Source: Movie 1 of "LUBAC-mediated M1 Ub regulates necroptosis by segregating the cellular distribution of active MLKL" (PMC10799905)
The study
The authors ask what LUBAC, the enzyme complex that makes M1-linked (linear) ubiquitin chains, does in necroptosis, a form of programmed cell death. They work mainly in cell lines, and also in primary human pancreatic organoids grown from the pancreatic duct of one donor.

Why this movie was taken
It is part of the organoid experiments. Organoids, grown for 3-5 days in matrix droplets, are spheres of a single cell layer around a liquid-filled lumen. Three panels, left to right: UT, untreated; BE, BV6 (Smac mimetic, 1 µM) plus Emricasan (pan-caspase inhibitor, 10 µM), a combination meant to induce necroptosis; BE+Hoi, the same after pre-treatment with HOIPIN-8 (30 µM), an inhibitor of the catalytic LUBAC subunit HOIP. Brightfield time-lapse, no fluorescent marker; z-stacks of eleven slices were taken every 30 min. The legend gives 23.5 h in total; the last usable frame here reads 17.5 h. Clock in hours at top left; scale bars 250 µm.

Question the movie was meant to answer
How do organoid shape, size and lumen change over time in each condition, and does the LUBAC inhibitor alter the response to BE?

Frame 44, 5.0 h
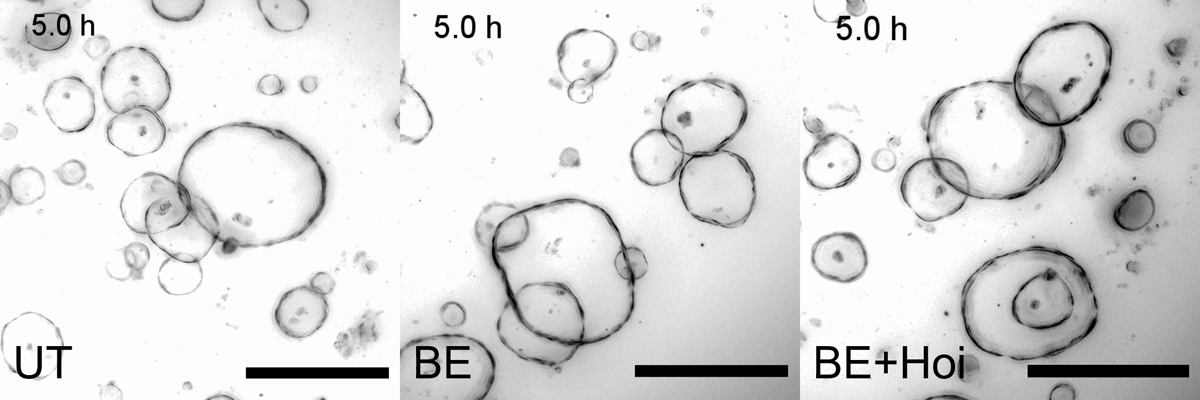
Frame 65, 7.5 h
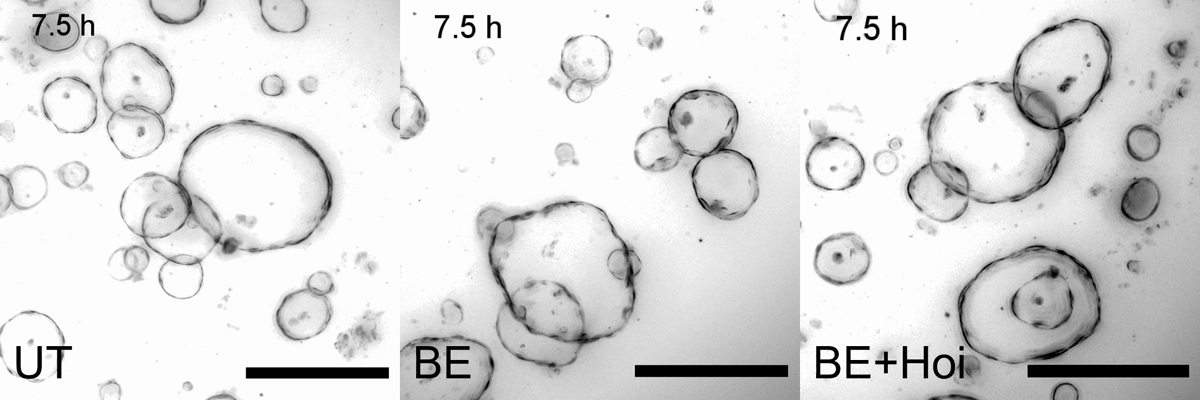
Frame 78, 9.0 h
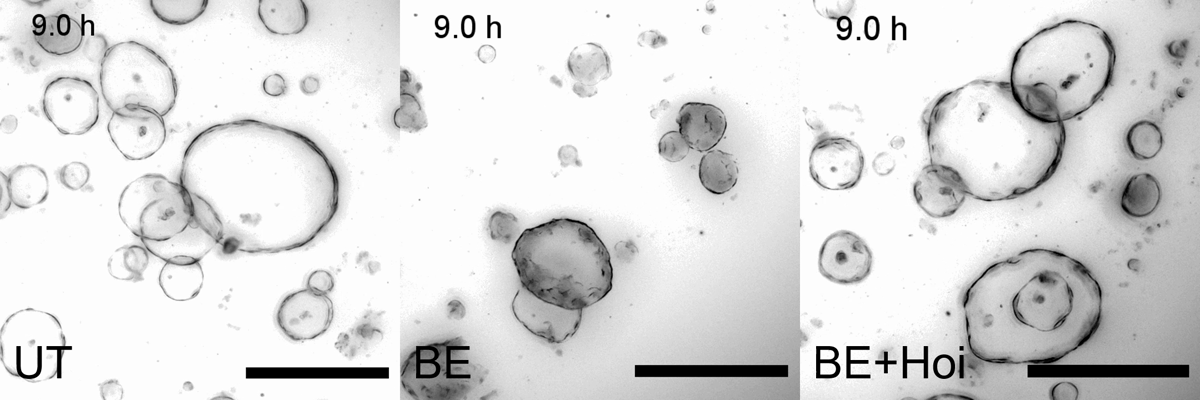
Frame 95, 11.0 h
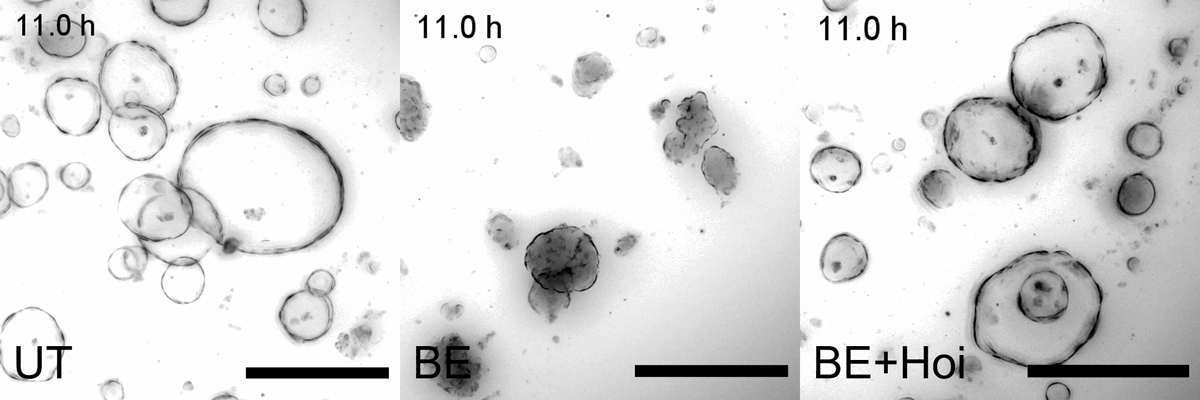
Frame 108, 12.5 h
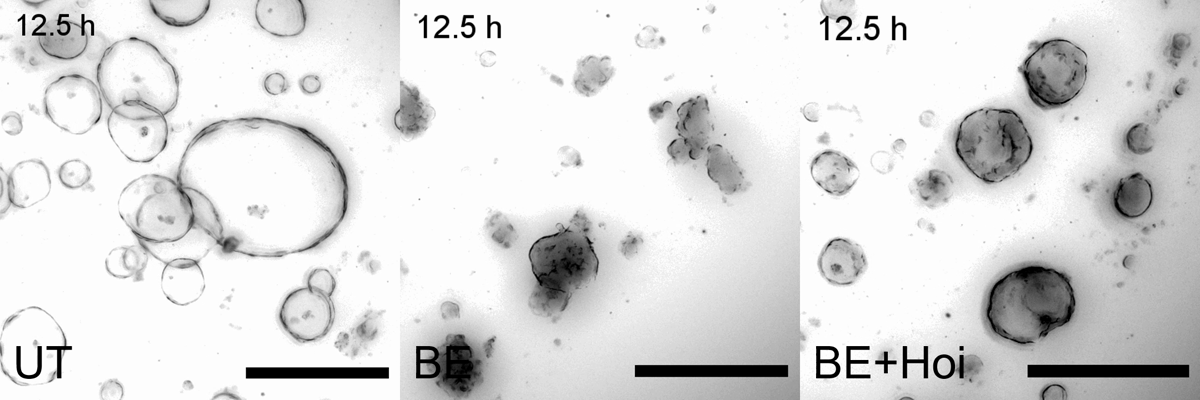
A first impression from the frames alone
HOIPIN-8 seems to separate an early stop in lumen growth from the later collapse. Seen: large BE+Hoi cysts enlarge like the others early on, stop at about 6-8 h, when BE cysts begin to deflate, then hold nearly constant until about 10-11 h before collapsing. Untreated cysts keep enlarging. Inference: BE may act in two steps. The first, reduced secretion or a slow leak, runs on schedule despite HOIP inhibition; the second, loss of the wall as a barrier, is delayed. Alternatives are sublethal membrane damage balanced by repair, a direct HOIPIN-8 effect on secretion, or tilt and matrix resistance changing the outline.

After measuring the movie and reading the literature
Drug-treated duct cysts stall before they collapse
In one field, the three large pancreatic duct organoids given a death-inducing drug pair plus a LUBAC inhibitor nearly stopped enlarging at about the time unprotected ones began to shrink, held their size for a few hours and then collapsed, a pause that the paper's own growth curve already shows.

Pancreatic duct organoids are fluid-filled cysts, so their outline reports the balance of secretion, wall growth and leak. The first reader saw that large cysts given BV6 + Emricasan after HOIPIN-8 stop growing about when BE cysts begin to shrink, hold size, then collapse.

I start with what went against the two-step reading. Movie 2 repeats the experiment with birinapant and adds an MLKL-inhibitor (NSA) arm. Late growth there is low in BiE+Hoi and in 6 of 6 BiE+NSA cysts, while untreated cysts gain a median 4.35% of area per hour. Yet compared with each cyst's own early rate, the slowdown is no larger than in untreated cysts (p = 0.59 and 1.0). Half of the cysts in each inhibitor arm grew under 2% per hour from the start. Movie 2 therefore shows low growth, not a timed stop. No well received HOIPIN-8, NSA, Smac mimetic or Emricasan alone, so a direct inhibitor effect cannot be excluded. 3D volume and luminal leak are untested.

What holds is the Movie 1 observation. Contours were traced at each half-hour timepoint and checked by overlay. In 3 of 3 large BE+Hoi cysts, growth at 7-9.5 h is 0.3, 1.2 and 0.3% per hour, against a median 3.3 in five untreated cysts. They stall at 5.5-8 h and lose area from 10-11 h. The large BE cysts B1 and B4 stop at 6.5 and 7.5 h and are shrinking by 8-8.5 h. Across all six BE+Hoi cysts the slowdown exceeds untreated (p = 0.03 in area, 0.004 in radius), but this includes three small cysts that were already shrinking: H4 follows the BE schedule, and H5 and H6 lack the long plateau.

The source paper already plots this. Supplementary Fig. S6A shows BE+HOIPIN-8 flat at about 5-7.5 h, then falling some 2-3 h after BE, while untreated cysts rise. The plotted 'volume' is projected area averaged over organoids. The text speaks only of delayed collapse. Fig. 6, S6B-C and S7 show no further time course. The nearest other papers opened cover pancreas organoid size oscillation and the same drugs in breast organoids.

Verdict: a real stall in three large cysts, already in the paper's curve. HOIPIN-8 delays collapse without restoring growth, which is consistent with two separable steps but does not show them. The remaining new point, low growth of NSA-protected cysts, is a lead. The deciding test is each inhibitor alone, and with BE, following lumen volume and dextran retention from 0 to 12 h.

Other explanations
1. HOIPIN-8 or NSA itself slows growth. For: early growth is low in both inhibitor arms of Movie 2 (p = 0.015, 0.03) and in Movie 1 in area, while BE alone matches untreated early in Movie 1. Against: Hoi and BE cannot be told apart early (p = 0.38), and BiE alone is also low early in Movie 2 (2.95). About 30%; no inhibitor-alone well.

2. One slowed process: partial membrane damage balances filling, then wins. For: gradual decline of H5 and H6; BE cysts also slow before shrinking; NSA cysts drift down slightly at 10-17 h. Against: NSA cysts do not collapse by 17.5 h, if MLKL is fully blocked. About 18%.

3. Ordinary behaviour: size oscillation, ageing medium, size dependence. For: published in pancreas organoids (PMC7903752); small untreated Movie 2 cysts also slow (V5 7.8 to 1.6, V6 11.5 to 6.2 %/h). Against: the large untreated cysts U1, V1, V4 grow at 3.6-4.8 %/h at 7-9.5 h. About 8%.

4. Projection, tilt, matrix resistance or tracking. For: 2D only; overlapping cysts. Against: settings agree for H1 and H3, and the paper's own curve agrees. About 4%.

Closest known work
PMC10799905 (source, opened) is the nearest: the same stall and delayed fall are plotted in S6A. Left over: the per-cyst view, the two-step reading (not established here) and low growth in the BiE+NSA arm (not plotted).

PMC13226679 (opened at passages): breast organoids, BiE rescued by Nec-1s, NSA or HOIPIN-8; HOIPIN-8 acts downstream of MLKL phosphorylation. Same drugs; no lumen-growth stop in the passages read.

PMC7903752 (opened at passages): pancreas organoid lumen area, growth by secretion, oscillation and collapse. Same readout, no death stimulus.

PMC10807165 (abstract only): pro-inflammatory cytokines stimulate CFTR-dependent secretion in porcine pancreatic duct epithelium; against a simple 'inflammation cuts secretion' account. PMC10937908 (abstract only): lumen size as a fluid-transport readout.

Six searches showed no report of an MLKL-independent growth stop before necroptotic collapse; they cover open titles and abstracts only.

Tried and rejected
Withdrawn after checking: that NSA cysts 'also stop' at a set time. Paired late-minus-early change is no larger than untreated in Movie 2 (p = 0.59 to 1.0), and the stop rule fires in 6 of 11 untreated cysts. Also withdrawn: that Hoi cysts clearly grow slower early in Movie 1; true in area, not in radius (p = 0.43). Rejected: one synchronous switch (stops span 4-8 h in BE+Hoi, 4-7.5 h in BE). Rejected: splice or repeated-frame artefact. Discarded: all post-collapse contours, including late BE rates as numbers (settings disagree, e.g. B1; shrinkage itself is plain by eye). A five-setting run gave no output.

